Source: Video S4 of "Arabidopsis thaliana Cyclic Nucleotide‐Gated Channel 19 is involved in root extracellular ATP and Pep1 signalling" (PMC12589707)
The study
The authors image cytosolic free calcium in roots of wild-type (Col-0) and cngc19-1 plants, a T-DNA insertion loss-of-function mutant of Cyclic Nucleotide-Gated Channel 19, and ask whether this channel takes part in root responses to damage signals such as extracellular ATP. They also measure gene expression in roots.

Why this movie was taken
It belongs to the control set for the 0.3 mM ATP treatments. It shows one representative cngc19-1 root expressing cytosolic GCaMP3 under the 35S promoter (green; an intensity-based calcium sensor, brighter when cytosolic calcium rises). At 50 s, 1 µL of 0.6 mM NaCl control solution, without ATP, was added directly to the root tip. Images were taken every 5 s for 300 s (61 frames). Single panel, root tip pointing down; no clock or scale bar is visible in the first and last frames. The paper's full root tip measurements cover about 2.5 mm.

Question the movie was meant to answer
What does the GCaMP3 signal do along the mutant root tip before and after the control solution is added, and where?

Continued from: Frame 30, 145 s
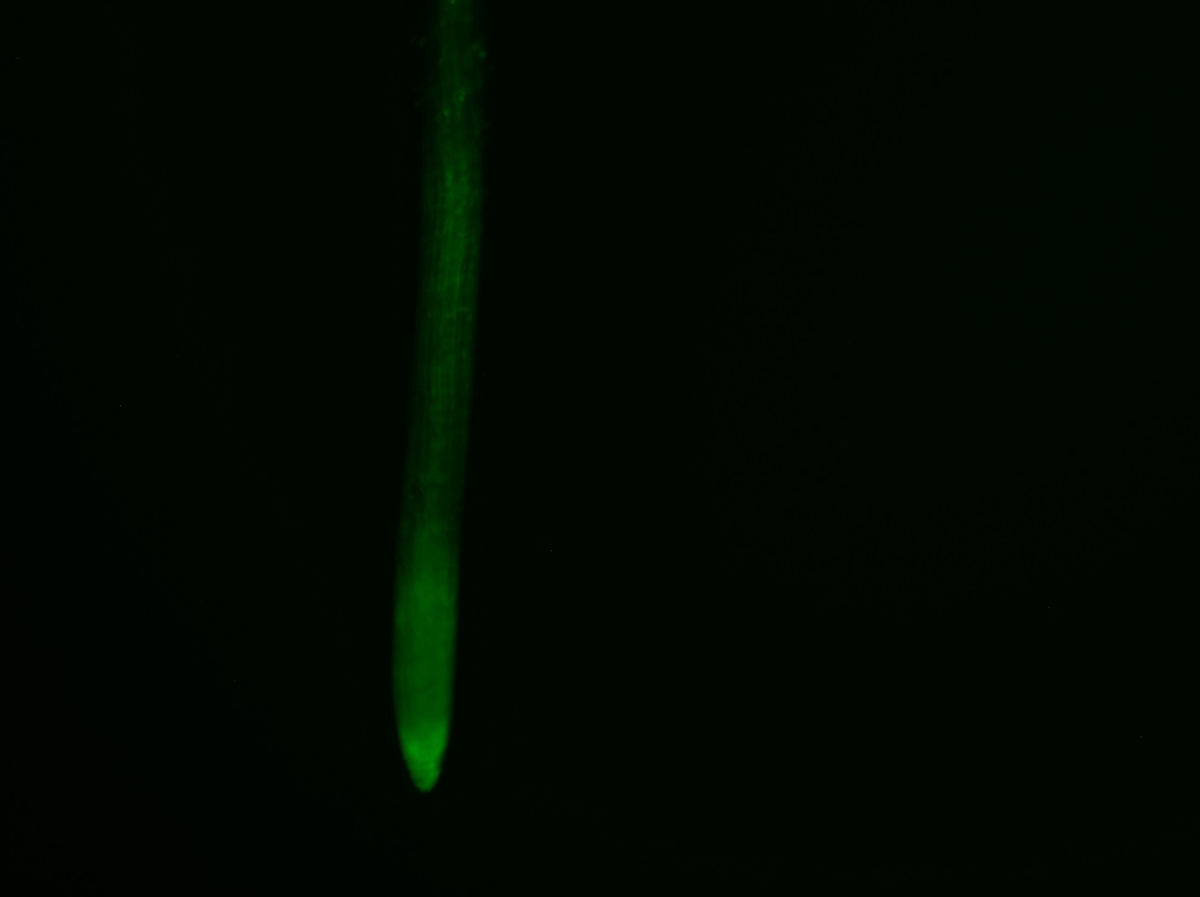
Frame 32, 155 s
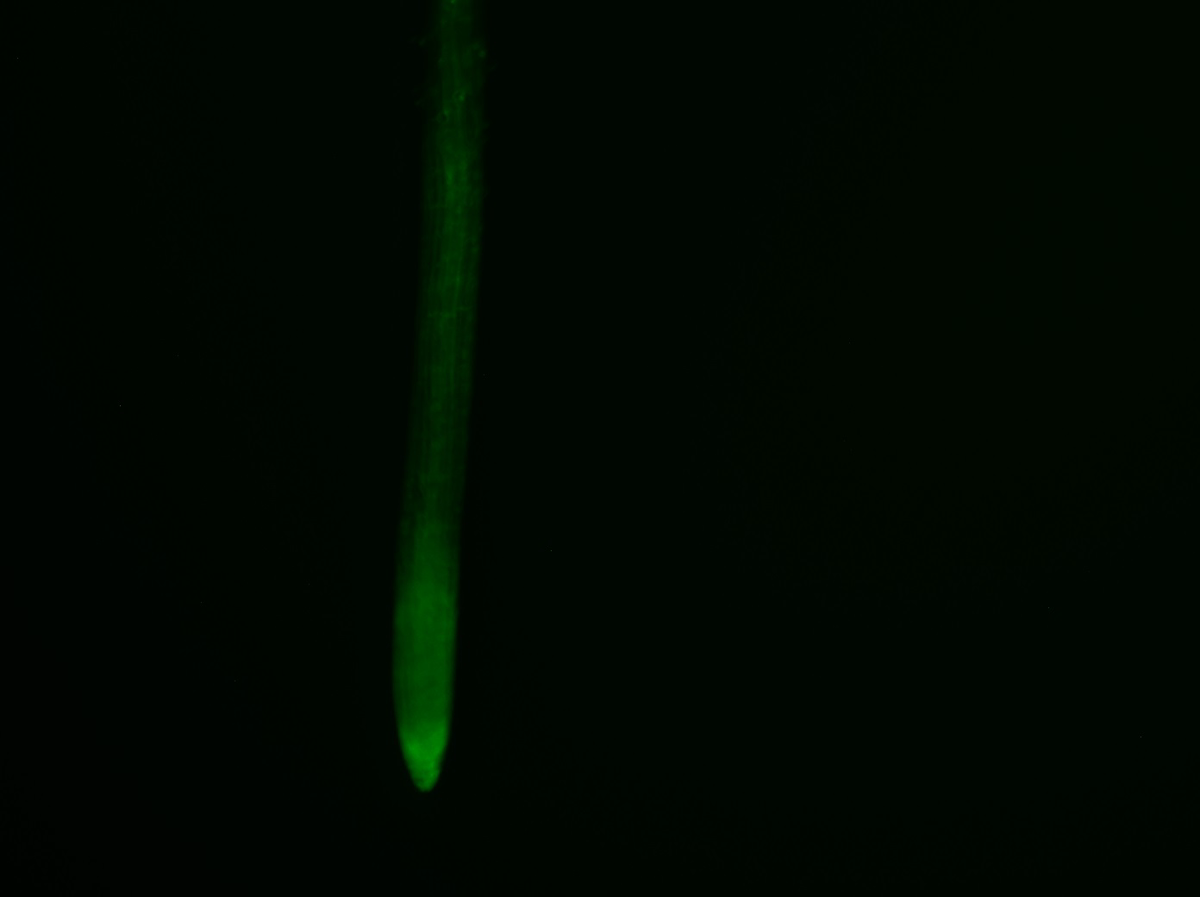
The mutant root is now clearing its second calcium rise from the older tissue, starting with the cells that joined it first. From 145 to 155 s GCaMP3 falls clearly from the elongation zone up to the first root hairs, while hair-bearing tissue above is at or just reaching its peak. The cap keeps its brightness, so dimmer illumination is unlikely. Pumps and vacuolar exchangers are probably overtaking entry or release in shootward order, and the rise is weaker in the oldest tissue, so the spreading signal seems to lose strength there.

Cells entering elongation fade only marginally, near the end of their recovery from the first rise. In the upper meristem the weak late signal holds at its highest level, about 30 percent above the start and about three times the change in the cap. It stays diffuse with no sharp front, so entry or release and removal there are roughly balanced. The meristem thus responds later and far less than the cells behind it, and neither response needs functional CNGC19.

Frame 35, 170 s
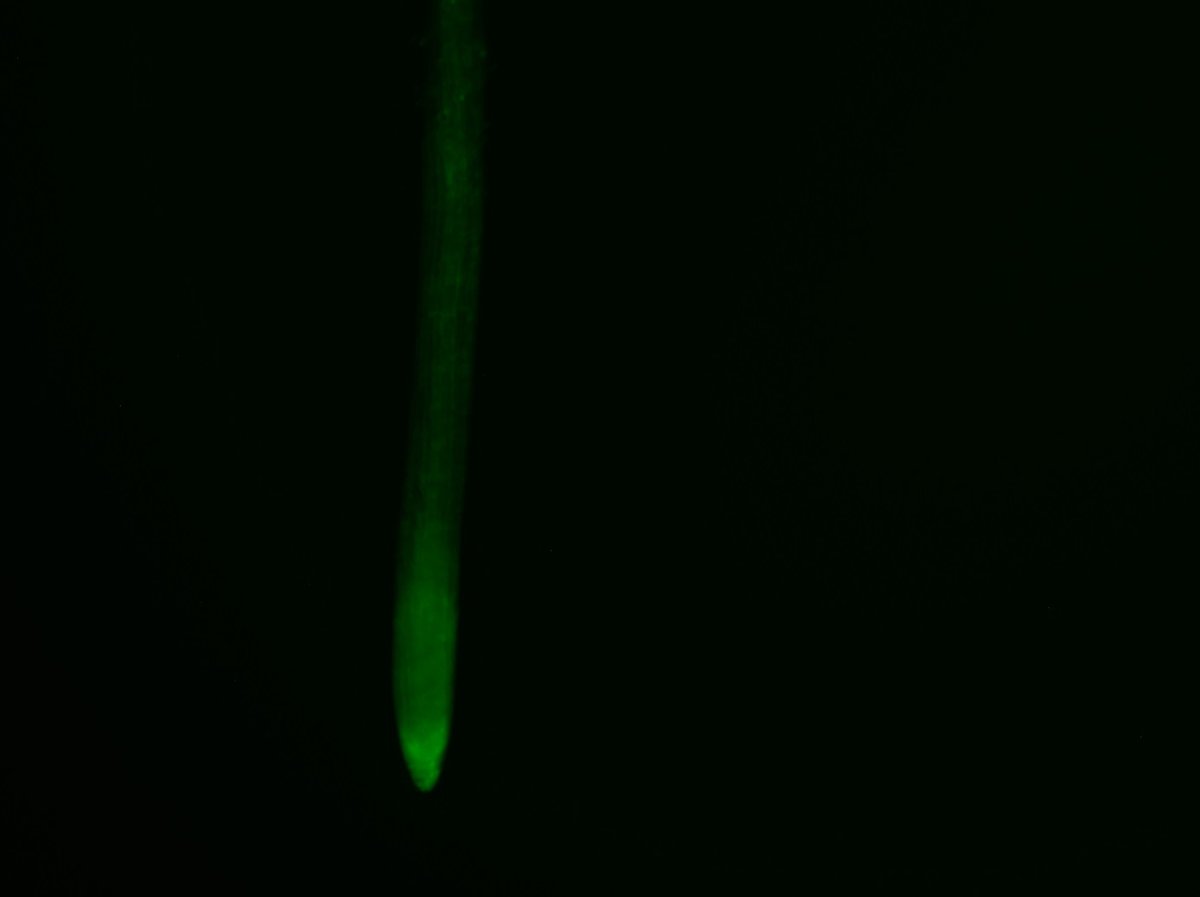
The mutant root's older tissue is losing calcium quickly now, so its second rise is being cleared along nearly its whole length. From 155 to 170 s GCaMP3 sheds over a third of its remaining rise between the elongation zone and the root hairs, while hair-bearing tissue, which rose last, lags. Patches fade in place in central and flanking files, and the cap and lower meristem hold their brightness, so bleaching or dimmer illumination cannot explain the fall. Pumps and vacuolar exchangers are probably meeting little new entry or release there.

In the upper meristem the weak late rise has just begun to fall, and the cells next closer to the tip gain at most a percent or two, so the tipward creep is close to its end. Both spreads therefore fade at their far ends, one in young dividing cells and one in the oldest visible tissue. Loss of relay strength or of responsive channels could set these limits. Clearance proceeds without functional CNGC19.

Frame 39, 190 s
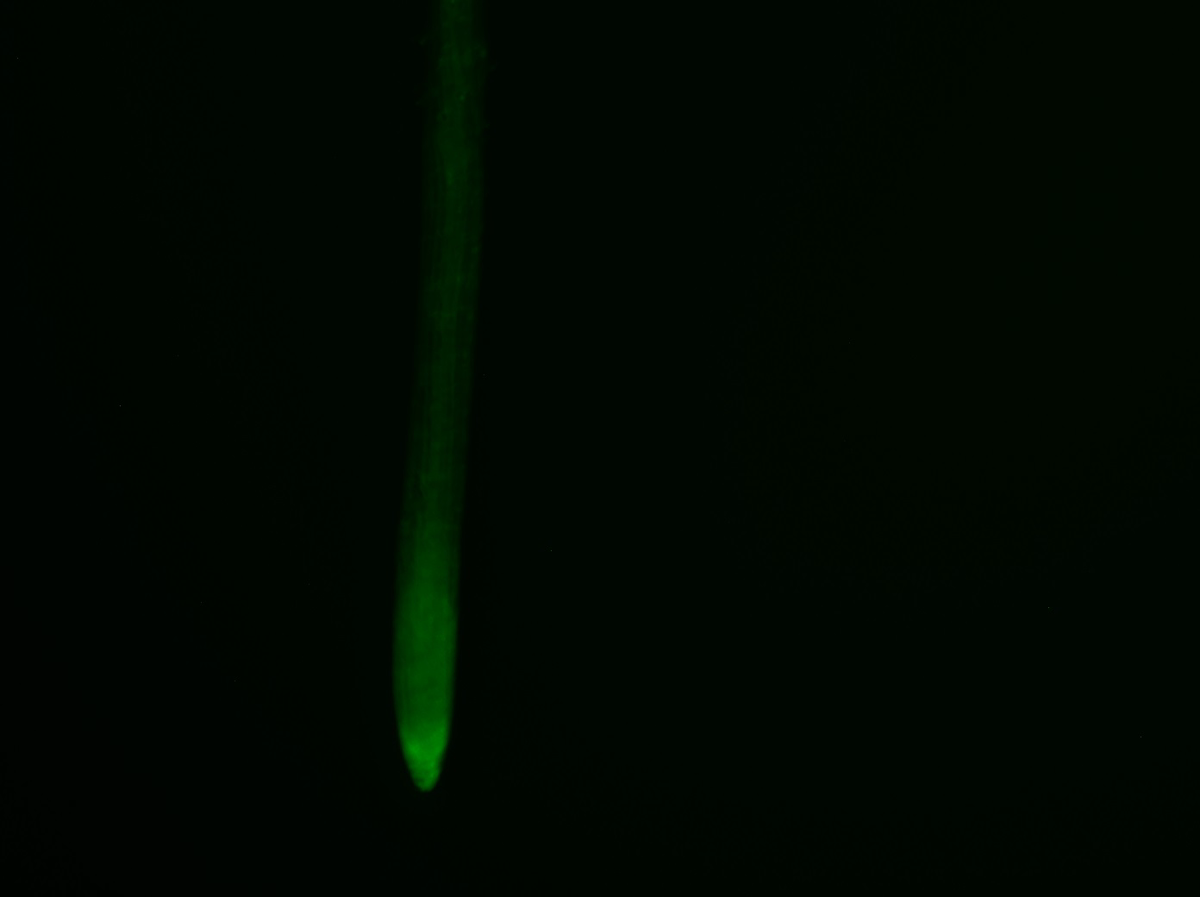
The mutant root has cleared most of its second calcium rise, and its older cells are becoming more alike as they near rest. From 170 to 190 s GCaMP3 drops to within about a quarter of its starting level over most of the older tissue, while hair-bearing cells, the last to rise, remain about half above theirs. One elongated central patch fades in place and is still just visible at 190 s; that file probably started higher, clears more slowly or holds more sensor. No patch re-brightens, so pumps and vacuolar exchangers probably face little new entry or release here.

The upper meristem now falls too, from about a quarter to about a sixth above its start, while the cap and lower meristem are almost steady. This decline, with no new front below it, supports a real but weak late calcium rise in upper meristem cells that is now being cleared. Slow focus drift could add to the fading, but the steady cap argues against bleaching or dimmer illumination. The tipward spread appears to be over.

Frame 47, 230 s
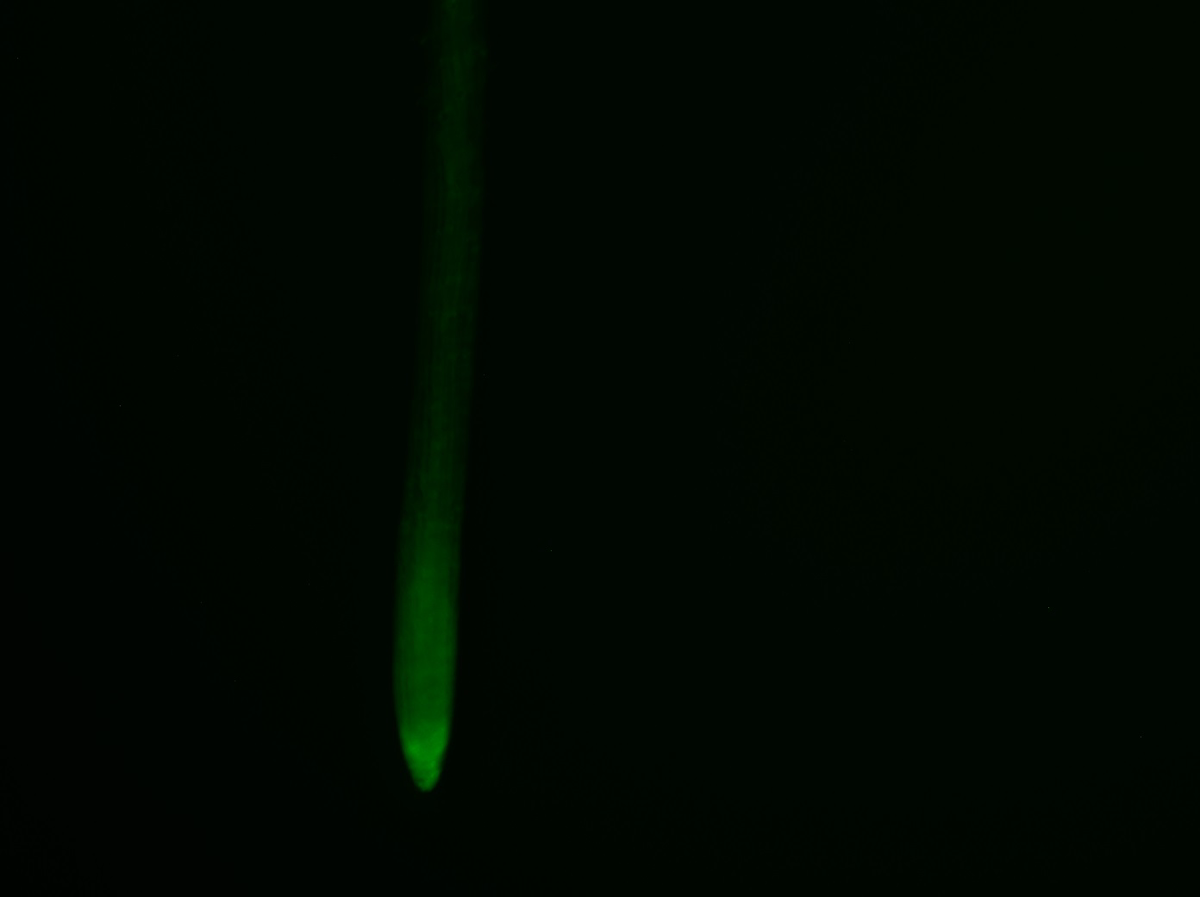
The mutant root finishes clearing both calcium rises from 190 to 230 s. In the older tissue GCaMP3 falls to about its starting level, and the hair-bearing cells that rose last lose most of what remained. In the upper meristem the weak late rise fades to within a few percent of its start, in small gradual steps and without any front moving on. Pumps and vacuolar exchangers are probably removing the last of the excess calcium in both zones, so the youngest and the oldest responders recover at about the same time although they were reached by spreads running in opposite directions.

The cap and lower meristem dim by a few percent over the same time. Since they change alike, that small loss may be optical, for instance as the liquid settles, and need not be calcium. Patches in the older tissue are almost lost and its files look nearly uniform. No new rise appears, and recovery continues without functional CNGC19.

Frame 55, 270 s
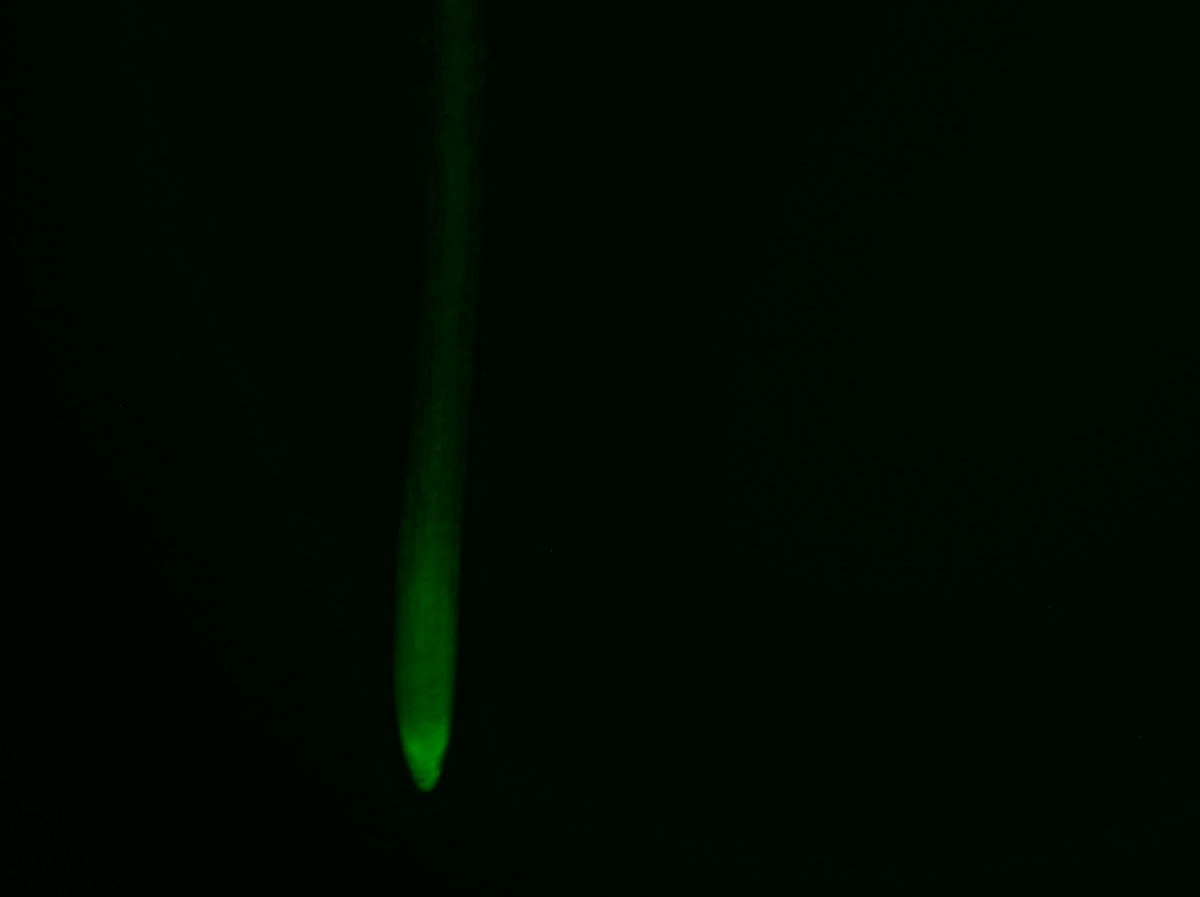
The mutant root has nearly settled: from 230 to 270 s its cells show no new calcium rise. GCaMP3 in the cap and meristem returns to within a few percent of its starting level, and the faint meristem patches keep their places, so no front is passing through. Entry or release is therefore probably close to balance with pumps and vacuolar exchangers again in these zones.

Most of the older tissue keeps fading slightly and is now below its level before the drop, by up to about a quarter, while its files look nearly uniform. Calcium may have dipped under its earlier rest as pumps overshoot, but this tissue is dim, and a small change of focus, bleaching or the liquid film around the root could do the same; a single-intensity sensor cannot separate these. The cap keeps its brightness and its stronger flank, which argues against strong bleaching overall. No third rise has followed the two seen in the older tissue, and recovery from both did not need functional CNGC19.

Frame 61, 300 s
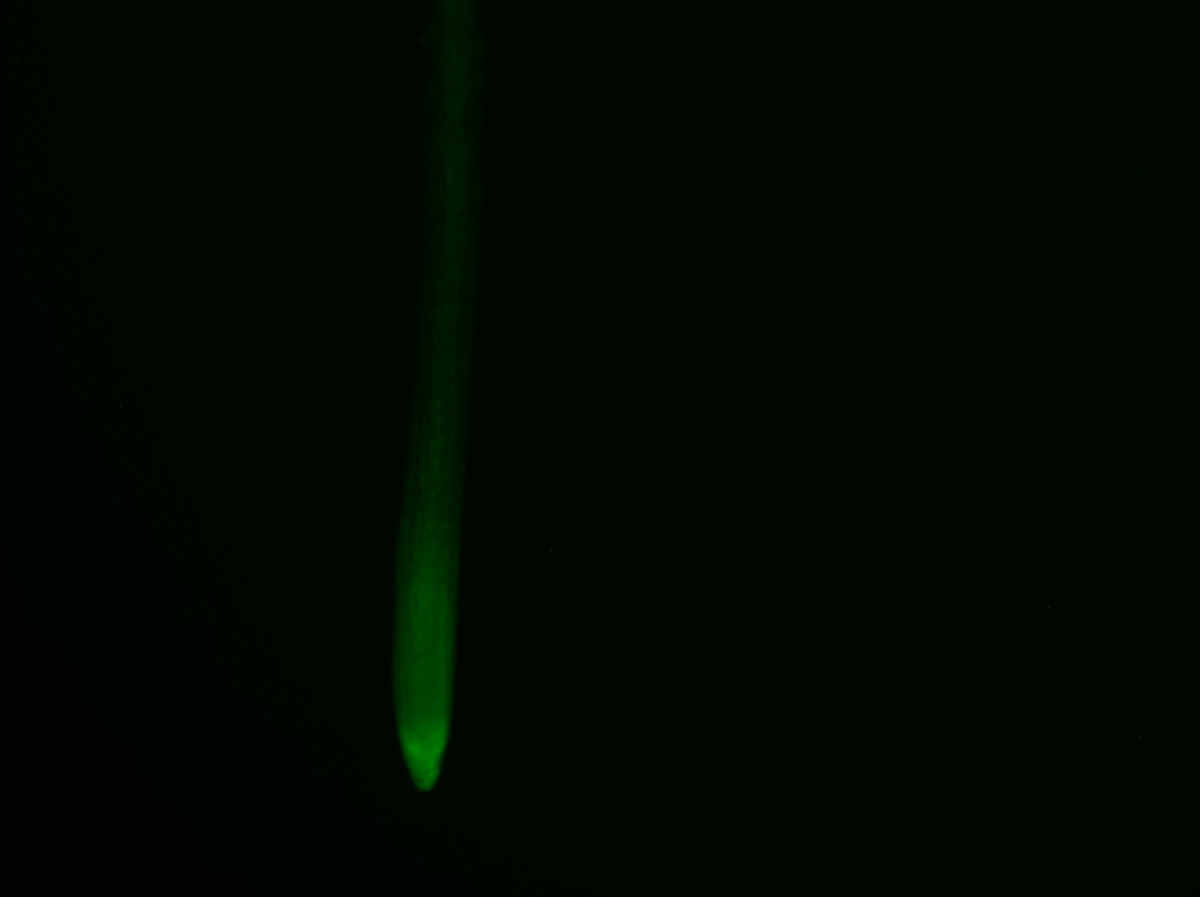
The mutant root is back at rest near the tip: from 270 to 300 s GCaMP3 stays within a few percent of its starting level in cap and meristem, and no patch re-brightens or travels. Older tissue sinks a little further and ends a fifth to a third below its level before the drop, so it is not exactly restored. Focus, bleaching or the liquid film may explain that as well as lower calcium.

Over the whole movie, the ATP-free drop evoked a two-phase response. A fast rise began in late elongating to maturing tissue and ran tipward, slowing smoothly until it faded in the upper meristem. From about 85 s a second rise grew in older tissue that had nearly recovered, moved shootward into the root hair region by about 155 s, and cleared by 230 s. The cap showed no clear response. Wetting, touch, flow or hypo-osmotic shock is the probable trigger, and functional CNGC19 was not required for either phase. ATP responses in these zones must therefore be judged against this control. One mutant root cannot show whether CNGC19 changes their size or speed.

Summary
Root cells keep cytosolic calcium low with pumps and vacuolar exchangers, so brief channel opening gives a fast rise that removal then reverses. This cngc19-1 root was steady from 0 to 50 s, with GCaMP3 brightest in the cap and apex, probably partly because cytoplasm-rich cells hold more sensor. At 55 s, just after the ATP-free drop, calcium rose in late elongating or early maturing cells, and at 60 s it filled the older tissue and ran tipward. The front then slowed smoothly, without a pause, and faded in the upper meristem, where a weak rise of about 30 percent peaked near 155 s. Older tissue peaked at 60 s and had nearly recovered by 80 s, then rose a second time from about 85 s. This second rise spread shootward at about a tenth of a root width per second, almost tripled the signal below the root hairs at 130 to 135 s, and reached the hair region by about 155 s. Both phases had cleared by about 230 s. Touch, flow or hypo-osmotic shock probably triggered the response; other work finds such effects of control drops (PMC7503278).

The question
GCaMP3 is steady before the drop, then shows two phases. The first (55 to about 80 s in older tissue) travels tipward and reaches the upper meristem late and weakly. The second (about 85 to 200 s) is confined to older tissue and travels shootward. The cap shows no clear response: it changes by about a tenth, as the lower meristem does, which may be optical. By 300 s cap and meristem are back at their start, while older tissue ends a fifth to a third below it. The movie answers what happens and where clearly, but not why: touch, flow, bending, osmotic shock and salt are not separated. The companion wild-type root given the same solution (Video S3) shows the same tipward creep and a second rise in older tissue, and the paper's Figure S1 reports the two genotypes as statistically similar for this control. Neither phase therefore seems to need CNGC19; single roots cannot exclude a small effect.

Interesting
1. Older tissue responded twice, with the second rise travelling away from the tip. The pattern is sure: it is large, the cap does not follow it, and the wild-type companion also rises twice. The mechanism is not: a shootward relay, a second stimulus as the liquid settles, or graded delays would all fit. Test: faster imaging with a cut or a local channel blocker across the path, and a touch without added liquid.

2. The first rise swept through older tissue within 5 to 10 s, then slowed to a few micrometres per second near the meristem. A fast shared stimulus could precede a weak cell-to-cell relay, or younger cells may simply respond later. The slowing is sure, the reason is not. Test: local touch with and without calcium channel blockers, and matched versus diluted medium to separate osmotic shock.

3. The meristem responded late and little, and the cap not clearly, although the drop was aimed at the tip. In the wild-type companion the rise went further into the meristem. Dividing cells may lack the relevant channels or feel less strain, and roots may simply vary. Test: many roots of each genotype with a ratiometric sensor, with gentle pressing or bending of each zone.

